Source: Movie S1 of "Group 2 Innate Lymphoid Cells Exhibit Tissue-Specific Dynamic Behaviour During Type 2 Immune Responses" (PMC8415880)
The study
The authors use intravital microscopy in anaesthetised CD2-GFP/IL-13-tdTomato dual reporter mice to film ILC2s and T cells in lymphoid organs and small bowel, at rest and after helminth infection or helminth egg injection.

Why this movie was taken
It compares Peyer's patches (lymphoid tissue of the small intestine) of uninfected mice and mice 5 days after subcutaneous injection of Nippostrongylus brasiliensis larvae ("Nippo 5 dpi"). Green is CD2-GFP (T cells); red is IL-13-tdTomato. Red cells without green are IL-13+ ILC2s; a cell with both colours would be a Th2 cell. ILC2s are shown without and with cell tracks. The file opens on a single uninfected view and ends with red IL-13 cell tracks side by side, uninfected left, infected right; the order of clips between is not stated. Depth 48 µm; one Z stack at least every 40 s; playback 10 frames per second. Scale bar 50 µm. An h:min:s clock is printed in the first frame but not in the last.

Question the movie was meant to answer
Do the size and movement of IL-13+ ILC2s in Peyer's patches differ between uninfected and infected mice, and if so how?

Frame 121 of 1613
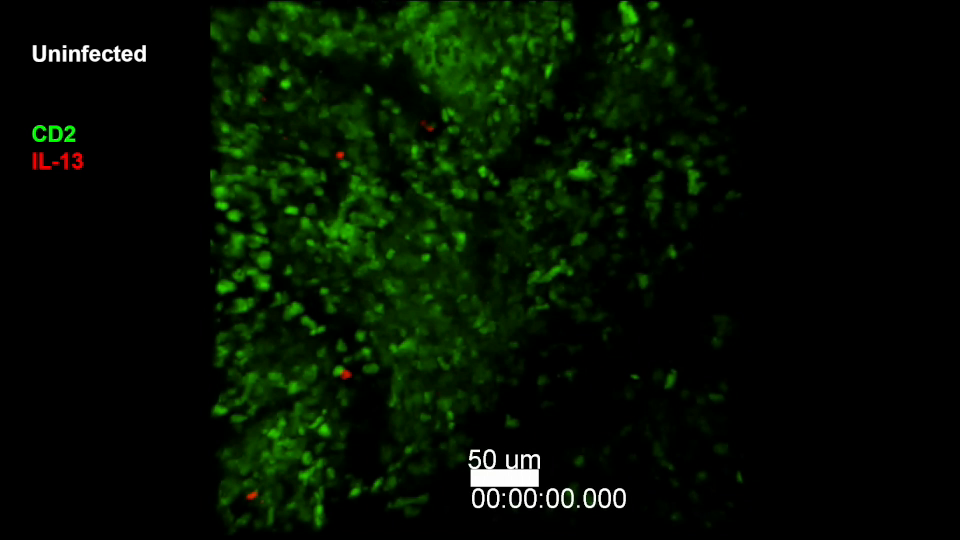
A Peyer's patch samples the gut contents through its overlying epithelium and brings antigen to B and T cells, and CD2-GFP marks its many T cells here. Scattered among them are ILC2s, which lack antigen receptors and, in other work, respond to epithelial alarm cytokines such as IL-25 and IL-33 by making IL-13, which drives mucus secretion and worm expulsion. N. brasiliensis larvae injected under the skin travel through the lungs and usually reach the small intestine within days, so day 5 tests whether infection changes the size and movement of these ILC2s.

This patch is uninfected and at time zero. T cells crowd most of the tissue, while the poorly labelled gaps are probably B-cell areas, vessels or stroma. Only about four or five IL-13-tdTomato cells are visible, well separated, so a few ILC2s express the reporter even without worms, although the reporter shows gene expression rather than secretion. Most are compact, roughly 7–10 µm across, consistent with resting lymphocytes. One touches a T cell beside a dark gap, but a single image cannot separate contact from chance proximity. No cell clearly carries both reporters, so Th2 cells are not evident. Motility cannot yet be judged.

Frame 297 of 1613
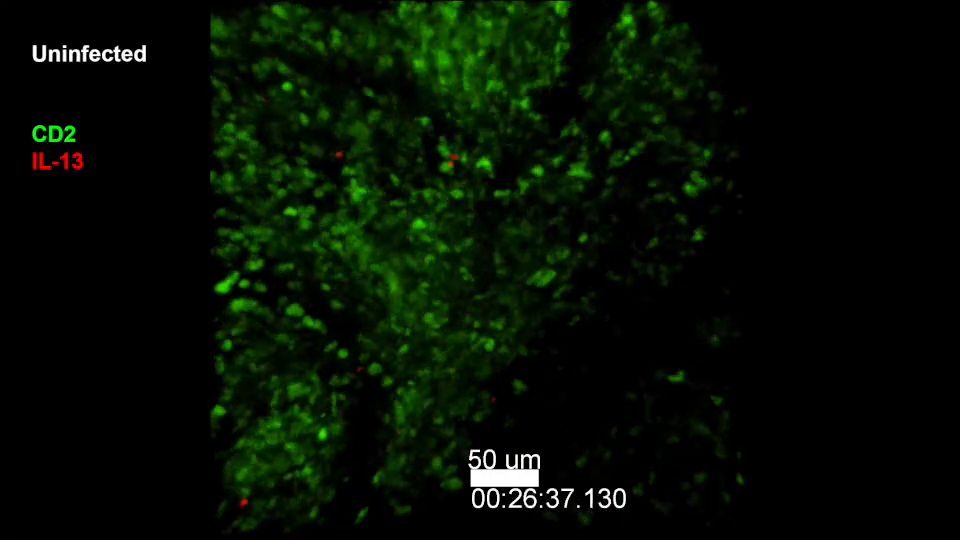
In this resting patch, IL-13+ ILC2s behave unevenly: most stay near one place while one patrols. Over about 27 minutes the ILC2 bordering the dense T-cell area moves into it, reverses, and comes back out past its starting level. If this is the same cell throughout, its path is roughly 110–120 µm, about 4 µm/min, yet it ends only about 30 µm from its start. So far that looks like searching rather than directed migration. It changes shape as it goes, stretching and becoming lobed, as expected of actin-driven amoeboid crawling. Its brief double signal probably reflects overlap with T cells, and doesn't establish a Th2 identity.

A second ILC2 to its left barely shifts, which argues against tissue drift as the cause, and the lowest one creeps slowly, about 12 µm one way and then 20 µm back. The ILC2 by the dark gap stays pressed against its T-cell neighbour for 11–12 minutes without moving; the T cell then stretches and pulls away, so the T cell ends the pairing. Contact is plausible, but this is a projection through depth. The ILC2 then slides about 7 µm and fades, probably by leaving the imaged depth rather than losing reporter. T cells keep rearranging around them.

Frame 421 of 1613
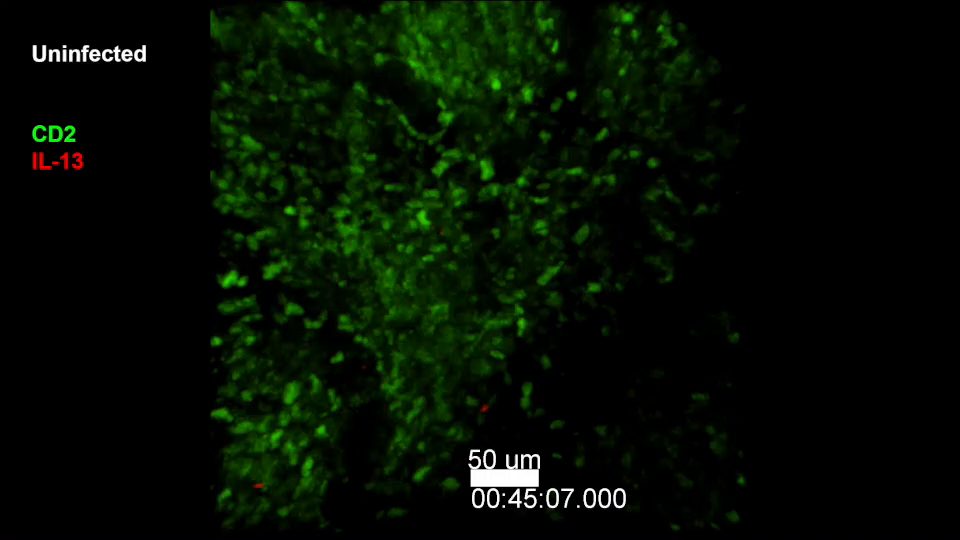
The resting ILC2s keep searching locally, and which cells are mobile changes over time. The patrolling ILC2 keeps the heading it took on leaving the upper T-cell area and moves on into the T-cell tissue below, advancing about 12 µm in the first three minutes. It then dims, and a faint IL-13 signal continues further along the same course. If this is the same cell, it has travelled roughly 50 µm in 18.5 minutes, about 3 µm/min, a little below its earlier pace.

The lowest ILC2 creeps slowly, then elongates and shifts about 15 µm in the last six minutes, ending close to where it began the clip, so its movement is a slow loop. The upper left ILC2 barely moves before fading. The ILC2 by the dark gap brightens again in the same place, supporting a change of depth over reporter loss. At the edge of the sparse region another ILC2, faint at first, crawls nearly 20 µm, dims, and from about 37 minutes crawls back around a small loop at about 4 µm/min. It therefore moves as fast as the patroller without going far, so pace and range are separate properties here.

T cells continue to rearrange; many look stretched, which could reflect crawling or tissue motion during scanning.

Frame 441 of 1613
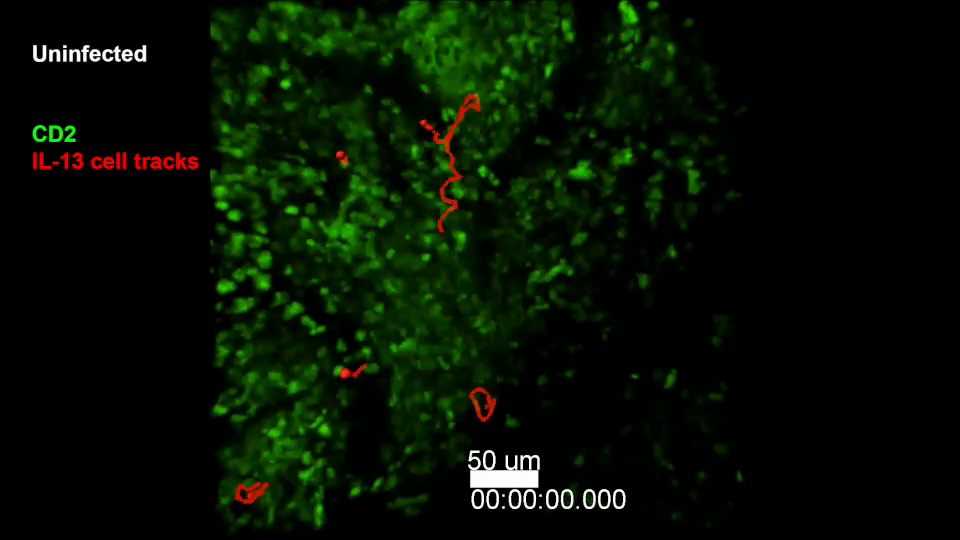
The resting ILC2s have not jumped to new places. The clock returns to zero and the same period begins again, now with cell tracks that summarise where the ILC2s went. The tracks confirm two behaviours: one ILC2 ranges widely while the others stay local. The long winding track spans about 105 µm and ends where the faint IL-13 signal was last seen, supporting a single patrolling cell that turned and moved deep into the T-cell area. If the short side branch is its start, its net displacement is about 75–80 µm over the whole period, although the reversal in the upper T-cell area argues against a straight, directed course.

Two lower ILC2s loop within about 30 µm, so they crawl but are confined, probably by adhesion or local cues. The ILC2 by the dark gap has a track about 20 µm long leading away from its T-cell neighbour, and the upper left one stays within about 10 µm. The bodies beside the tracks are the ILC2s themselves, back at their starting places. No infected tissue is shown yet.

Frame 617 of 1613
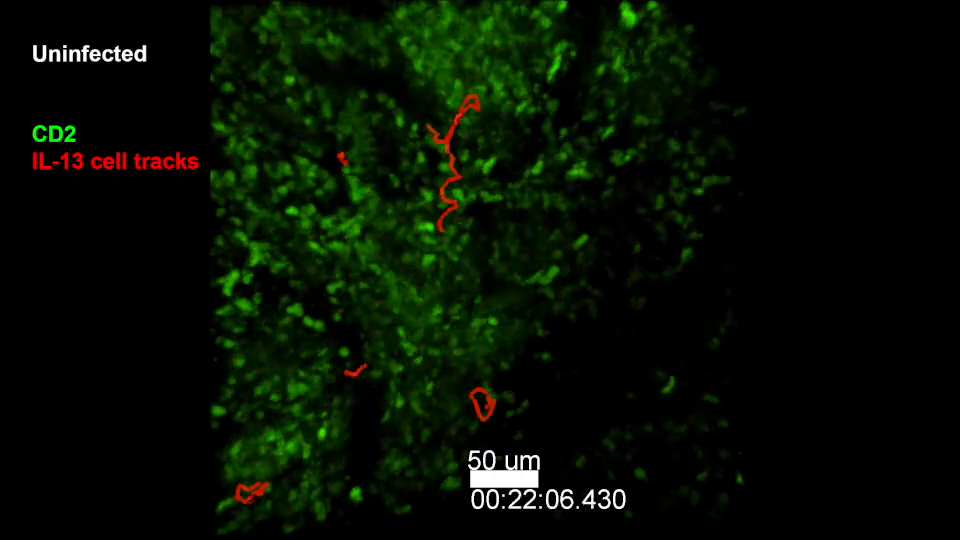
This replay shows that the ILC2 by the dark gap holds its ground while T cells around it come and go. It keeps within about a micrometre of the same spot for the first 13.5 minutes. The T cell pressed against it at the start stays for 11–12 minutes, then elongates and moves off, so the ILC2 did not cause their separation. Only afterwards does the ILC2 slide along its track, about 7 µm by 19 minutes, shrinking and dimming as it goes, probably because it sinks out of the imaged depth. Departure of the T cell could have released it, but the order of events alone cannot show that.

The patrolling ILC2 begins at the tip of the short side branch and moves along the main path into the upper T-cell area by about nine minutes, supporting that branch as its start. The upper left ILC2 stays put, so neighbouring cells under the same tissue motion behave differently, probably through local adhesion or guidance cues. The complete tracks are drawn throughout and don't show new movement. This is still resting tissue.

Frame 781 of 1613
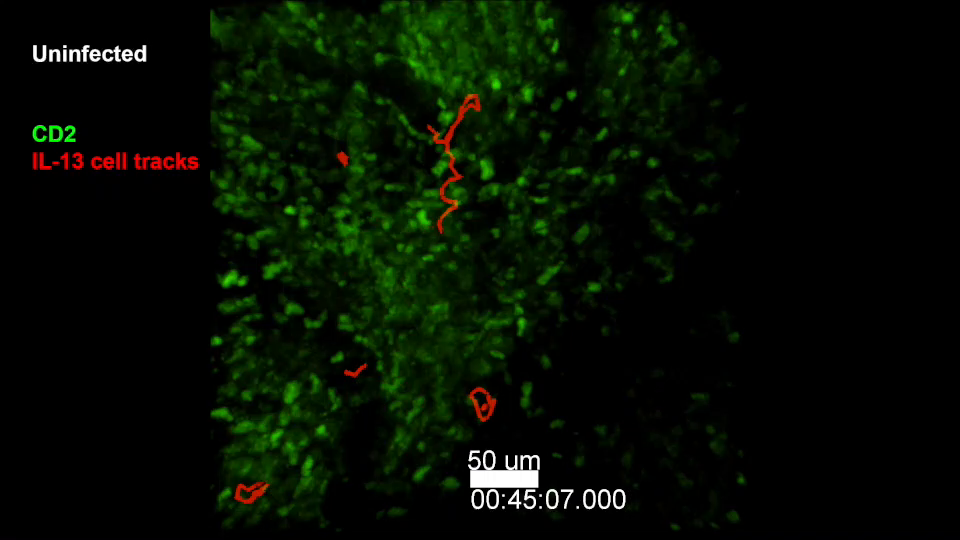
The patrolling ILC2 now makes a sustained run deep into the T-cell area, without the reversals of its earlier wandering. A small IL-13 body lies just below the branch point at about 26 minutes, at the next bend by about 31, and close to the deep end of the track by about 43. That is roughly 45–50 µm of net advance in 17 minutes, nearly 3 µm/min. These intermediate positions strengthen the case for one continuous cell. Its zigzag course fits amoeboid crawling around neighbours or along stroma, but no fibres or chemokines are labelled, so the guidance is unknown.

The upper left ILC2 stays within a few micrometres throughout, while T cells around both keep changing places. Such persistence in one cell and arrest in another points to local or cell-intrinsic control rather than whole-tissue drift. Double signal along the long track comes from T cells overlapping the drawn line, so it is not evidence of Th2 cells. The patch is still uninfected, leaving the infection effect untested.

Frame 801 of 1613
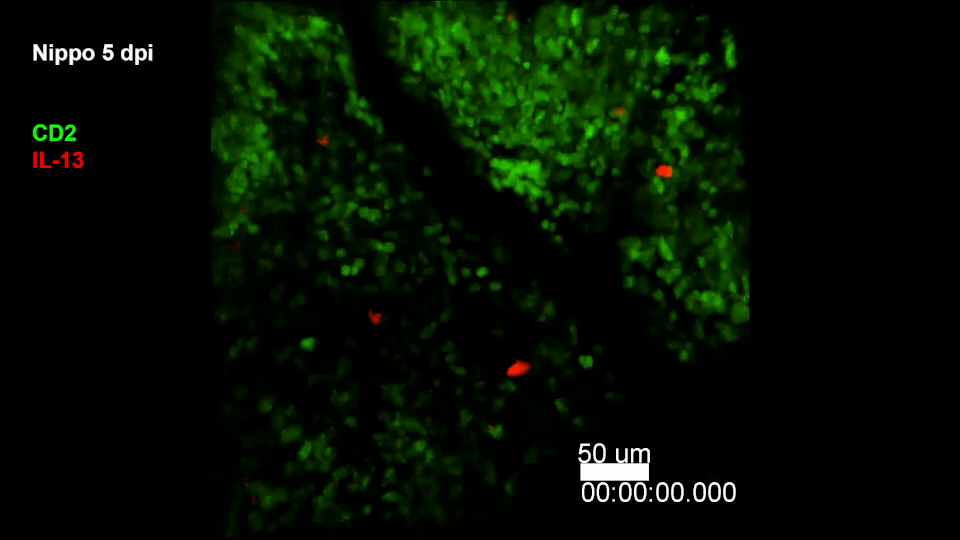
In the infected patch, some IL-13+ ILC2s look larger than the resting ones, as expected if worm-induced alarm cytokines had activated them; lymphocytes typically enlarge as they build up protein synthesis. This is a different tissue with the clock back at zero, so the change is a comparison between patches, not a response unfolding over time. The ILC2 in the sparse T-cell area is stretched to about 17 by 10 µm, and a bright one across the dark channel measures about 12 by 9 µm, against roughly 7–10 µm for most resting cells. Elongation could also mean crawling, and a brighter reporter can exaggerate size.

About five IL-13+ cells are clear, plus fainter ones, so there is no obvious large expansion. T cells pack densely beside the unlabelled channel, possibly a vessel or stromal boundary. One faint IL-13+ cell overlaps the T-cell area and one speck touches a T cell, but neither establishes Th2 identity. Movement can't yet be judged.

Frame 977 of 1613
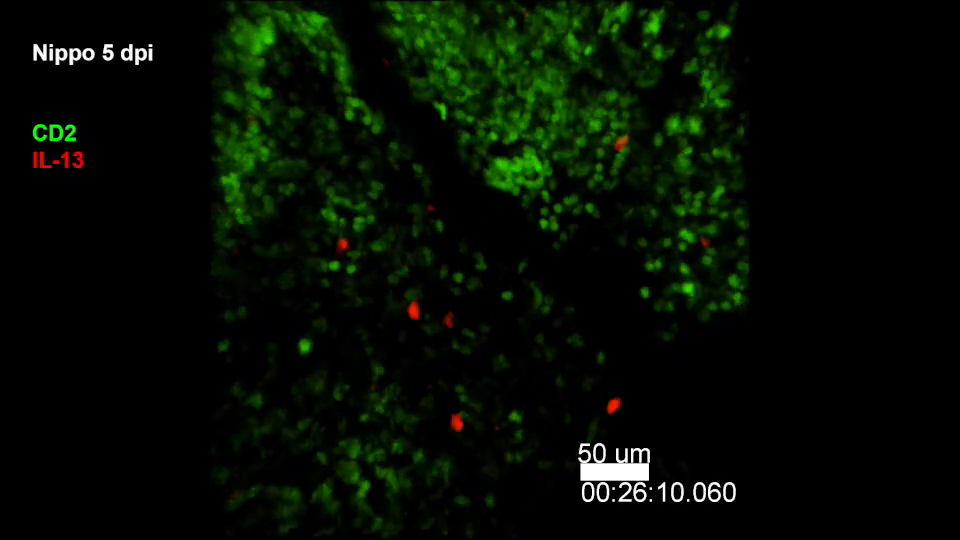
In the infected patch, several IL-13+ ILC2s are crawling at once, whereas in the resting patch one cell ranged while most stayed local. The large ILC2 in the sparse T-cell area travels at least 100 µm in 26 minutes, about 4 µm/min, ending about 60 µm away. Another appears near the far margin of the sparse side and advances about 90 µm in 21 minutes, near 5 µm/min. In the dense T-cell area a third enters from the opposite margin at about 16 minutes and crawls about 50 µm inward by 24 minutes, 6–7 µm/min. The channel and bright T-cell cluster stay put, ruling out drift. Infection therefore probably raises the share of mobile cells, and some also outpace the resting patroller, perhaps through alarm cytokines or chemokines.

A fourth ILC2 comes out of the T-cell-richer tissue at about five minutes, meets a fainter one at 15–19 minutes, and the two then part. Crossing paths in projected depth could explain this, and no exchange of signals is shown.

The large ILC2 shortens to roughly 12 by 9 µm, so its earlier 17 µm length partly reflected crawling. However, a compact body across the channel reaches about 12–13 µm, still consistent with activation. The brief pair across the channel is not a division: the second cell appears already about 18 µm from the first.

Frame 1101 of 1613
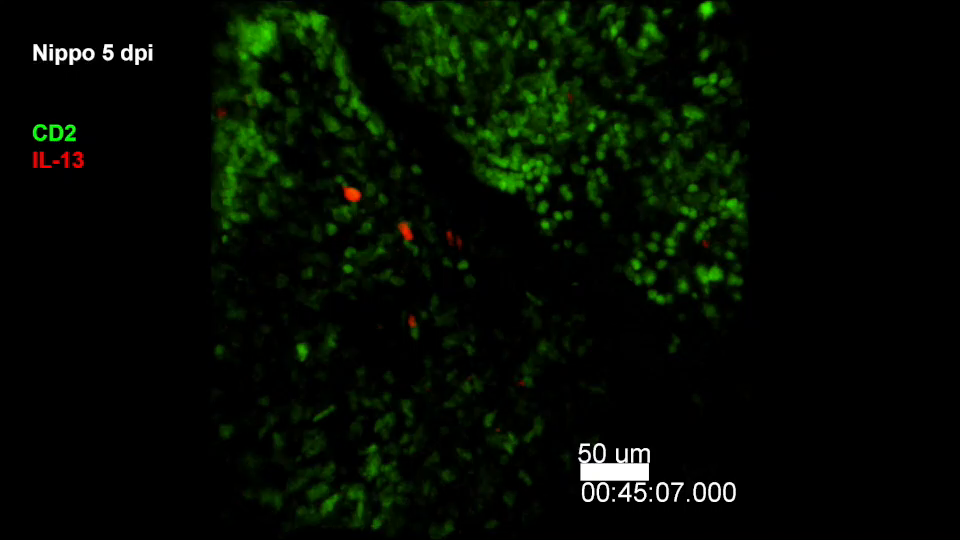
The infected patch keeps several IL-13+ ILC2s mobile, but not all of them travel far. The lower one loops over roughly 40 µm in about 13 minutes yet ends only about 15 µm from where it was at 26 minutes before disappearing, so local searching persists during infection. Others gather beside the channel, come within about a cell length of each other and spread out again. Crossing paths or a shared local cue could explain this, but no signalling is shown.

At about 27 minutes an ILC2 appears inside the upper channel, spreads into a lobed body of about 15 µm, moves about 15 µm to the border of the dense T-cell area and is gone by 30 minutes. The channel can therefore hold a crawling ILC2, although a full crossing is not seen. In the dense T-cell area, a large ILC2 appears, stretches to about 20 µm and leaves at the nearest margin between 32 and 40 minutes, averaging 6–7 µm/min, faster than the resting patroller. Another arrives near the channel and advances about 25 µm in six minutes; its compact body, about 13 by 11 µm, supports enlargement beyond crawling shape.

The bright T-cell cluster and a small IL-13 speck stay put, arguing against drift. One ILC2 keeps a mixed signal for several minutes among packed T cells, so overlap is likely, but Th2 identity can't be excluded.

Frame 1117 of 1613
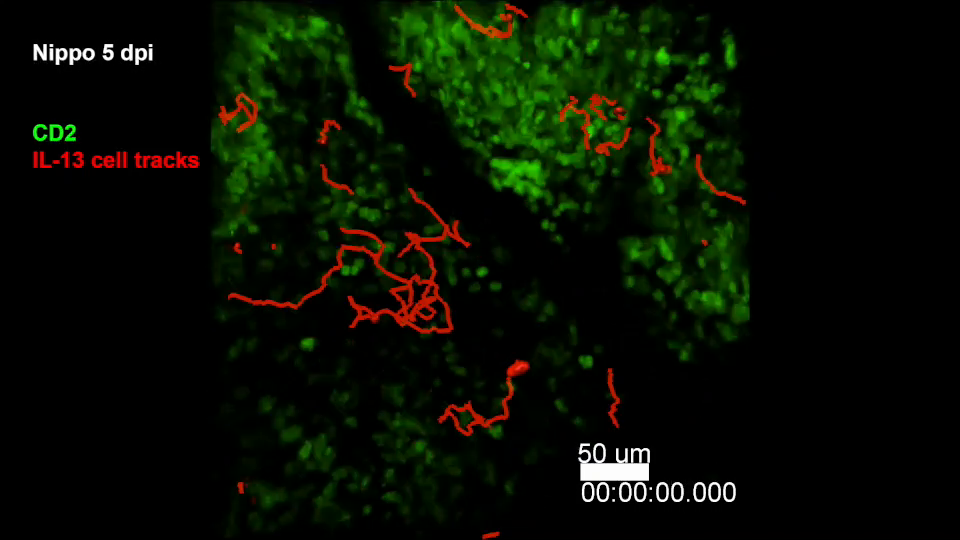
The infected patch has not jumped ahead: the clock returns to zero, and tracks now summarise the same period. They support infection engaging more ILC2s in wide-ranging movement than the single resting patroller. The large ILC2 sits at one end of a bent track reaching roughly 70–75 µm away, matching its earlier journey. Another path runs from the far margin for over 100 µm to meet a tangle about 70 µm wide, where several tracks overlap. The ILC2s there repeatedly turn and revisit the same tissue, probably through shared chemokine or stromal cues, although this doesn't show contact or signalling.

Movement remains mixed, with many short, hooked tracks in the T-cell area, one of them at the margin where the large ILC2 left. A smoother track of about 50 µm at the outer edge of the dense T-cell area matches the ILC2 that came in from there. No track spans the upper channel, but one short hook lies inside it, where an ILC2 was briefly visible, so the channel may hinder crossing without excluding these cells. Track number overstates cell number if ILC2s leave and re-enter the imaged depth, so it doesn't show expansion.

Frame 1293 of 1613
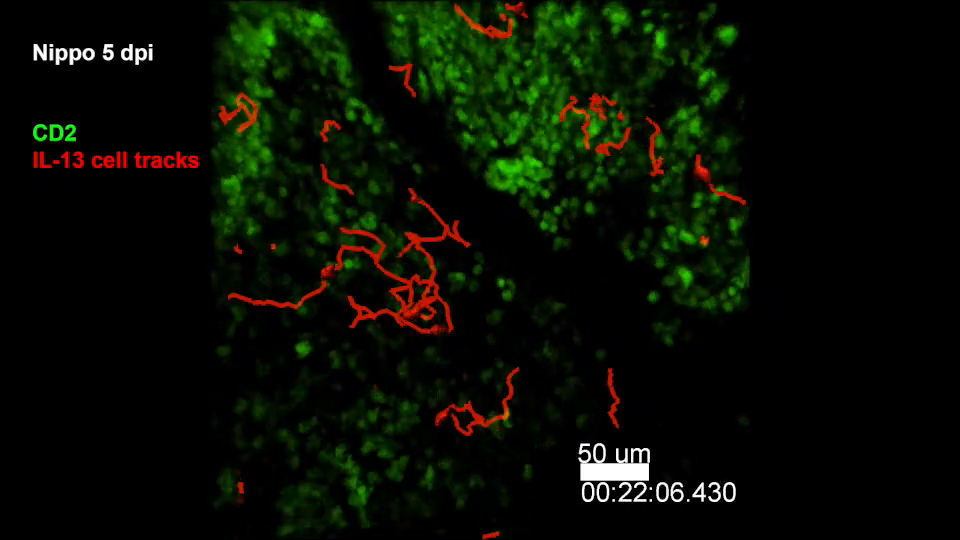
In the infected patch, ILC2s keep entering and crawling through the tissue, and following the bodies along their tracks gives each path a direction. In the T-cell area beyond the channel, an IL-13+ ILC2 lies stretched at the far margin at about 17.5 minutes and is nearly 30 µm further in by 22 minutes, over 6 µm/min. So the smooth track there records an entry, and at a pace above the roughly 4 µm/min of the resting patroller.

The large ILC2 covers about 35 µm in its first 8.5 minutes, near 4 µm/min, then reaches the turning end of its track by 22 minutes. Another advances inward from the opposite margin at a similar pace. Two ILC2 bodies briefly share a short track about 20 µm apart, so that track may not represent one continuous cell.

The bright T-cell cluster and a small IL-13 speck stay put while neighbouring T cells rearrange, so movement is cell by cell, probably through activation or local cues.

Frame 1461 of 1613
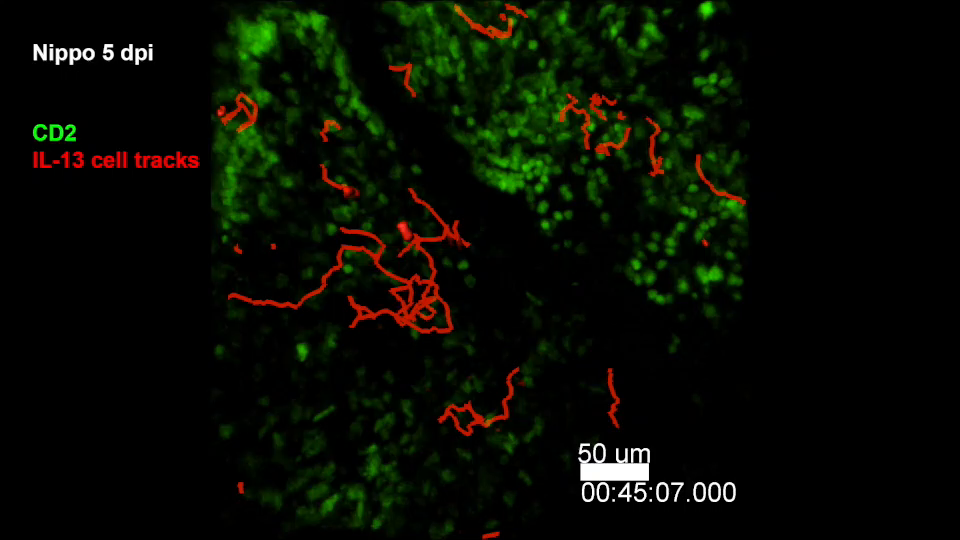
Infected ILC2s move in relays: different cells become active and then slow or disappear, so motility is widespread but intermittent. The ILC2 that entered from the margin on the sparse side covers over 20 µm between 22 and 26 minutes, about 5–6 µm/min. In the dense T-cell area, another advances over 20 µm by 30 minutes, then stays within about 10 µm until 35 minutes. Pausing could reflect adhesion or a local cue, and no partner cell is identifiable.

One ILC2 also crawls through T-cell-poor tissue, so it does not need a dense T-cell network to move. Another is visible inside the unlabelled upper channel at about 27–30 minutes, next to the dense T-cell border, and a short hooked track marks it; it may have crawled in or risen from another depth, and it is not followed across. Near the lower-density side of the channel, a bright ILC2 follows its short track for about 25 µm from 39 to 45 minutes, confirming the earlier estimate of 4 µm/min. A compact ILC2, about 13 by 9 µm, now lies nearby, again compatible with enlargement.

T cells in the bright cluster look dimmer, but CD2-GFP falls by about a quarter across the whole patch over the clip, so bleaching or depth is likelier than a change in the T cells.

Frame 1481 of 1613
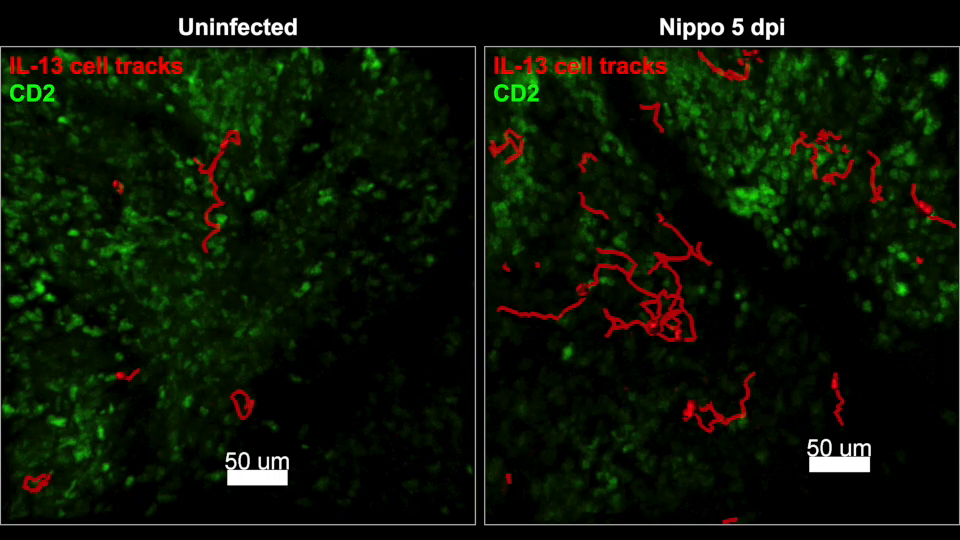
Side by side at matching scale, infection appears to broaden ILC2 movement: in the resting patch one IL-13+ ILC2 ranges about 105 µm while four others stay within roughly 10–30 µm, whereas in the infected patch several paths span 40–75 µm and the one from the sparse margin runs about 90 µm before it meets the tangle. That meeting is not one cell's journey: an ILC2 leaving the T-cell-richer tissue passed the junction at about five minutes, and the marginal ILC2 reached it only after about 25. Both patches were followed for around 45 minutes, so unequal filming time is unlikely to explain the difference. The infected cells' winding, overlapping paths suggest activated ILC2s surveying tissue by crawling, rather than streaming toward one target; alarm cytokines or chemokines are probable triggers, but neither is measured.

Some infected tracks are mere specks, which argues against tissue drift and shows that some cells remain confined. Infection therefore probably shifts the share of mobile cells. The infected patch has about four times as many tracks, but re-entry and broken tracks inflate that number, so expansion remains unproven. It is one patch per condition, and the tracks cannot report cell size.

